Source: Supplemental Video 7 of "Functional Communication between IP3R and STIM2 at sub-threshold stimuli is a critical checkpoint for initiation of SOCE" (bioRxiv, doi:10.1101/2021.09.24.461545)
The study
The authors image STIM2, an endoplasmic reticulum (ER) protein that senses ER calcium and can gather in clusters where the ER meets the plasma membrane. They ask what controls its distribution in cultured HEK293 cells, with and without stimulation.

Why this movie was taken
It is one of a set comparing cells with different IP3 receptors (IP3Rs, the ER calcium-release channels). These are IP3R-TKO cells, HEK293 cells lacking all three IP3R types, expressing YFP-tagged STIM2 from the weak TK promoter (label: Tk-S2). Single grey-scale panel; bright signal is YFP-STIM2. TIRF microscopy shows only the part of the cell next to the coverslip. One frame every 10 s; printed clock (min:s) from 00:00 to 05:10. The label reads Basal at first, then 5µM FSK (forskolin, which raises cAMP and activates protein kinase A, which can phosphorylate IP3Rs). The legend is inconsistent about the frame of addition (7 or after 12); follow the label. No scale bar is visible.

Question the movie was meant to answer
In cells without IP3Rs, how is STIM2 distributed near the plasma membrane, and does its number of spots, brightness or movement change, or not, after forskolin?

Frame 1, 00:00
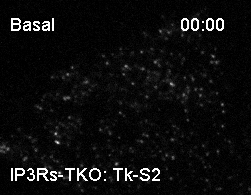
STIM2 spans the ER membrane and senses calcium in the ER lumen with an EF-hand domain. In other work, its sensor responds to small falls in ER calcium, so some STIM2 is already active at rest. It then clusters, binds plasma-membrane phosphoinositides through its basic tail and recruits Orai1 channels, which let in calcium to refill the store. IP3Rs normally release ER calcium, and could lower it locally near such junctions even at rest. These cells have none, so their ER can lose calcium only by other routes, such as passive leak. Forskolin will raise cAMP and activate protein kinase A while its IP3R targets are absent, testing whether STIM2 can respond without them.

Before stimulation, the cells hold a modest pool of YFP-STIM2 near the plasma membrane as small, mostly dim, separate puncta scattered across the adherent footprint, with a few brighter ones and faint haze between them. The puncta are probably STIM2 clusters at ER–plasma membrane junctions, and the haze unclustered STIM2 in nearby ER. Some clustering therefore persists without IP3Rs. Whether it is less than in cells with IP3Rs needs the companion movies, since weak expression also dims the signal, and one frame cannot show whether the puncta move.

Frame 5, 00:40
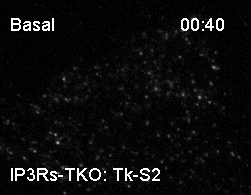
Without any stimulus, STIM2 is turning over beneath the plasma membrane, at some sites within seconds and at others over tens of seconds. Roughly two-thirds of the clearer puncta still have signal in the same place 10 s later, far more than chance would give, while the rest vanish and new ones appear nearby. A site at the cell margin holds STIM2 from the start, brightens sharply at 00:30 and is dimmer but still among the brightest at 00:40. A bright pair toward the opposite side also stays occupied. The whole pool, puncta and haze together, slips by about a tenth over these 40 s; bleaching or settling of the cell could explain so small a loss.

The puncta therefore look like a mixture of short-lived STIM2 assemblies and sites that keep some STIM2 for at least half a minute, probably ER–plasma membrane contacts. In other work, STIM1 rides growing microtubule tips through EB1, and STIM2 binds the related EB3 until ER calcium is depleted (PMC5732248); a few short rows of spots would fit that. Brief tethering, or ER moving in and out of the TIRF layer, could look similar at this sampling rate. High ER calcium, with no IP3R release, might explain the poor anchoring, but that is a guess.

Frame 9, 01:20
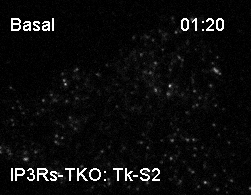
Still unstimulated, STIM2 keeps turning over at the plasma membrane without building up, so the pool now looks like a fluctuating steady state. About two-thirds of the clearer puncta still carry signal 10 s later, but far fewer do so without a break for a minute. In the upper part of the footprint, a bright punctum at 01:20 stands where there was little signal at 01:10, while others fade, and overall number and brightness show no net trend.

The clearest long-lived site is the one near the cell margin that flared at 00:30. It is now an elongated cluster, occupied throughout although its outline and brightest point keep shifting. STIM2 there is probably held at a longer-lived ER–plasma membrane junction, or repeatedly delivered to the same patch of ER. So some retention is possible without IP3Rs, though most clusters are shorter-lived.

A few short streaks, such as one in the upper interior at 01:10, would suit STIM2 on growing microtubule tips, but wriggling ER tubules could look alike. This churn is the baseline against which any forskolin response must be judged.

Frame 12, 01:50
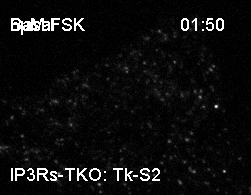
Forskolin is only just arriving: the label switches at 01:50, with both captions overlapping. Adenylyl cyclase has had little or no time to raise cAMP, so this interval is best read as baseline. STIM2 shows no population-wide gathering or loss; the puncta remain sparse and mostly dim.

Individual sites keep filling and emptying. The elongated marginal cluster loses its brightness by 01:30, leaving only faint spots nearby. STIM2 had been concentrated there since at least 00:30, so that site held it for nearly a minute or longer before the protein dispersed or left the TIRF layer. Across the footprint, a bright pair at the cell edge dims but stays recognisable until 01:40, then is lost in haze by 01:50.

Conversely, a faint spot near the opposite margin brightens sharply by 01:40 and is still there, brighter, at 01:50. STIM2 is probably accumulating at an ER–plasma membrane contact. Because this began under the basal label, it should not be credited to forskolin.

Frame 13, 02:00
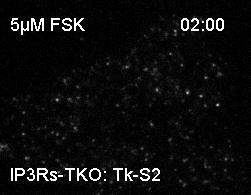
About 10 s into forskolin, STIM2 still shows no clear population response. Adenylyl cyclase may be starting to raise cAMP, but protein kinase A has had little time to act. Puncta across the footprint remain sparse and mostly dim.

STIM2 gathers at some sites and leaves others. Near the upper-left margin, a diffuse, elongated patch at 01:50 is replaced by one compact, brighter punctum in almost the same place. STIM2 there probably condensed at an ER–plasma membrane contact, although a new cluster could have arrived. A few brighter puncta also appear in the right half of the footprint, while others toward the lower edge fade. Those gains resemble the basal flicker. The whole field steps slightly sideways at this moment, which makes the pattern look reshuffled; allowing for that step, puncta persist as often as before.

The punctum that brightened by 01:40 remains near the right margin, dimmer but in place, so STIM2 has stayed there for at least 20 s. Its persistence predates any plausible drug effect.

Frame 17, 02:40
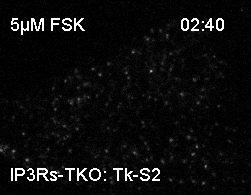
About 50 s into forskolin, STIM2 still shows no gathering beneath the plasma membrane. The pool has instead slipped further, to roughly a tenth below its level at addition, a small fall that bleaching could explain. Protein kinase A could now be active, but sparse puncta keep flickering as before; they look fainter at 02:20, then partly recover.

STIM2 appears to load and unload at particular ER sites. In the upper-right interior, one punctum brightens at 02:10, then fades to a faint spot in the same place by 02:40. Nearby, a site carrying weak signal since 02:10 becomes the brightest punctum in that region at 02:40. Another, toward the right margin, dims and recovers between 02:00 and 02:30. This supports the view that some spots mark lasting ER–plasma membrane contacts whose STIM2 content fluctuates, although vertical ER movement could do the same.

The right-margin punctum first seen brightening by 01:40 dims at 02:10 and is lost at 02:20 and 02:30; a faint spot returns in its place at 02:40. Forskolin did not visibly stabilise it.

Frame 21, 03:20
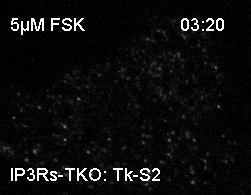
About 90 s into forskolin, when protein kinase A has probably become active, STIM2 has not gathered beneath the plasma membrane. The pool is at its lowest at 02:50, roughly a tenth below its level at addition, and has only drifted back toward that level by 03:20. In companion cells with their own IP3Rs, or with IP3R1 restored, STIM2 began to build up about 40 s after addition and by now stands well above baseline, so these cells are not following that course. Their puncta remain sparse and mostly dim; the upper footprint turns hazier at 03:20, which could mean that STIM2 has dispersed there.

Some ER sites clearly outlast the clusters that fill them. The punctum that was bright at 02:40 broadens and dims by 02:50, is nearly absent at 03:00, then reappears in almost the same place at 03:10 before fading into haze. The right-margin site emptied at 02:20 carries STIM2 again at 03:00 and 03:20. Another site is faint at 02:40, flares at 03:00 and is gone by 03:10. A site near the upper margin keeps some STIM2 throughout. This strengthens the idea of lasting ER–plasma membrane contacts with fluctuating occupancy, although vertical ER movement remains possible.

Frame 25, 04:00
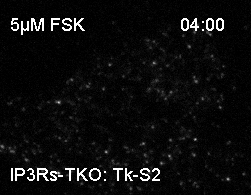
More than two minutes into forskolin, when protein kinase A has probably had time to act, the STIM2 pool beneath the plasma membrane has only climbed back to about its level at addition. Puncta in the upper footprint are more distinct at 03:50 and 04:00 than at 03:20, but the gain is small. The haze at 03:20 therefore was not the start of a lasting dispersal, and recruitment beyond baseline is not yet visible.

STIM2 keeps filling and emptying individual sites. The right-margin site that first lit up at 01:40 brightens again at 03:30, dims at 03:40, is empty at 03:50, and a spot reappears almost in place at 04:00. Its repeated refilling over more than two minutes suits a lasting ER–plasma membrane contact with fluctuating occupancy, though new clusters could have arrived there each time. A brighter punctum higher along that margin appears at 03:40 and is gone 10 s later. At the left margin, STIM2 gathers by 03:50 and brightens further by 04:00, much as single sites did before forskolin. Without IP3Rs, any cAMP rise has not visibly converted this turnover into stable clustering.

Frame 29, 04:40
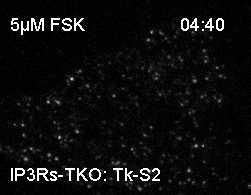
Nearly three minutes into forskolin, STIM2 has begun to increase modestly beneath the plasma membrane even without IP3Rs. Clear puncta become more numerous and brighter from 04:10 to 04:40, and the total signal rises to about 14% above its level at addition, roughly where the movie began. The gain comes without any visible sharpening, so better focus alone is a poor explanation; a late cAMP effect, a slow drift of ER into the TIRF layer, or recovery from the earlier dip would all fit. It is far weaker than in the companion cells with IP3Rs, where the signal has nearly doubled by now.

One ER site gives good evidence for a lasting contact. In the right interior, STIM2 is present at nearly the same position in every frame from 04:00 to 04:40. It brightens at 04:30, alongside a weaker neighbouring punctum, then dims again. STIM2 probably exchanges or gathers there while the contact remains. Basal occupancy of a single region lasted similarly long, so this need not reflect cAMP.

Other sites hold STIM2 more briefly. A punctum in the upper interior flares at 04:10, is faint by 04:20 and is lost by 04:40. A nearby bright spot at 04:30 weakens within 10 s. Retention therefore varies between sites, perhaps with local tethering or ER movement.

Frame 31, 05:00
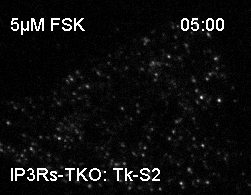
Just over three minutes into forskolin, the modest rise in STIM2 beneath the plasma membrane continues without IP3Rs. Puncta blur into haze at 04:50, then sharpen by 05:00. The total signal does not fall during the blur, so this is probably focus rather than STIM2 leaving, and at 05:00 it stays nearly a fifth above its level at addition.

Several ER sites near the right margin keep some STIM2 through all three frames. Two of them, moderately bright at 04:40, become the brightest puncta in the field by 05:00 without clearly moving. STIM2 has probably accumulated at contacts already in place, since both exceed their 04:40 level. A third site nearby persists and gains a neighbour by 04:50.

Elsewhere STIM2 disperses: a bright punctum at the upper-left edge fades to weaker spots, and a pair near the upper margin gives way to a diffuse patch. Gains now outweigh such losses overall, but unevenly across the footprint. Whether cAMP drives them cannot be told, because a slow approach of the ER to the membrane would raise puncta and haze together in much the same way.

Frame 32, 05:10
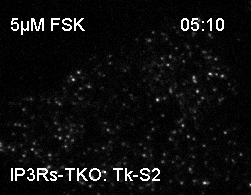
At the end of the record, about 3 min 20 s into forskolin, STIM2 beneath the plasma membrane is at its highest, roughly a quarter above its level at addition and a little above 00:00, with more bright puncta than at any earlier time. The rise is small and late. In the companion cells with IP3Rs the signal roughly doubled over the same period, so the strong response is missing here.

Turnover has not slowed. The two brightest puncta at 05:00 have not held their STIM2: one dims in place and the other leaves only faint signal, so that accumulation was brief. Their neighbours gain instead. A dim spot beside the first brightens, as do two sites along the right margin, all nearly in position, and the upper-left edge site that faded at 04:50 is bright again. A bright punctum also appears deeper in the footprint where little signal stood before.

STIM2 probably loads and unloads at lasting ER–plasma membrane contacts, though vertical ER movement remains possible. About as many puncta survive 20–60 s as before forskolin, so any added STIM2 has not been converted into stable clusters. The movie does not itself confirm a cAMP rise, and without an untreated recording the late gain cannot be assigned to forskolin.

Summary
STIM2 sits in the ER membrane, senses falling luminal calcium, and can cluster at ER–plasma membrane junctions, where it is known to recruit Orai1. These cells lack IP3Rs, so their ER calcium can fall only by other routes, such as leak.

From 00:00 to 01:40, unstimulated cells kept a sparse set of mostly dim STIM2 puncta beneath the plasma membrane. The total signal slipped by about a tenth in the first 40 s, perhaps by bleaching, and then held level. About two-thirds of the clearer puncta still had signal in place 10 s later, but only about one in six kept it without a break for a minute. Some sites, such as one at the cell margin, stayed bright from 00:30 to 01:20.

After the label changed at 01:50 the same turnover continued. The pool dipped to its lowest at 02:50, regained its level at addition by about 04:00, and then rose modestly. By 05:10 it was roughly a quarter above the level at addition and about a tenth above 00:00, with more bright puncta than before. Sites that emptied and refilled in place suggest that some mark lasting contacts with variable occupancy. Vertical ER movement could mimic part of this.

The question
Without IP3Rs, STIM2 forms scattered, mostly dim puncta, and forskolin causes no early gathering. For two minutes after addition, number and brightness stay at or below the level at addition (compare 01:50, 02:50 and 04:00). A small increase in both follows at 04:10–05:10. It is not explained by sharper focus, but a slow drift of ER toward the membrane could produce it. The lifetime of puncta does not visibly change: about as many survive for 20–60 s late in forskolin as before it.

Companion movies sharpen this. In wild-type cells and IP3R-null cells with IP3R1 restored, the signal begins to rise about 40 s after the label change and roughly doubles by 05:00. About 96% of wild-type puncta persist for 10 s at rest, and about 68% for a minute, rising to about 81% late in forskolin. In the rescued cells, basal turnover is nearly as fast as here, but one-minute survival roughly doubles, from 13% to 28%. Persistence at rest therefore differs between cells with IP3Rs, while a prompt, strong gain accompanies IP3Rs in both.

The movie answers the question largely: the strong response is missing within about 3 min 20 s. It does not show that cAMP rose, each condition is a single field, display contrast may differ between movies, and no untreated recording shows whether the late gain belongs to forskolin.

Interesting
Some sites refill in place. One at the right margin lit up at 01:40–02:10, emptied, and carried STIM2 again at 03:00, 03:20–03:40 and 04:00–04:10. STIM2 may load and unload at lasting contacts (moderate confidence). Faster TIRF with a STIM-independent contact marker, such as an extended synaptotagmin or MAPPER, plus a general ER marker, would separate exchange from ER movement.

Single puncta flare while their neighbours do not, before and after forskolin (for example 01:40–01:50 and 05:00). Local ER calcium dips or chance clustering could cause this (low confidence; vertical movement is an alternative). Simultaneous ER-calcium imaging, or a STIM2 mutant with altered calcium affinity, would test it.

The late rise lifts puncta and haze together, whereas in the companion cells the puncta gain a larger share of the signal. Here more ER may be coming near the membrane rather than STIM2 condensing into clusters (low confidence). A general ER marker and a vehicle control would decide.

Puncta sometimes lie in short rows, such as the one near the right margin at 05:10. STIM2 may follow microtubules, since it binds the tip protein EB3 through an SxIP motif while ER calcium is high (PMC5732248), or a cortical ER tubule (low confidence, since chance alignment is possible). Imaging EB3 or tubulin with an ER marker, and testing nocodazole or an EB-binding mutant, would distinguish these.

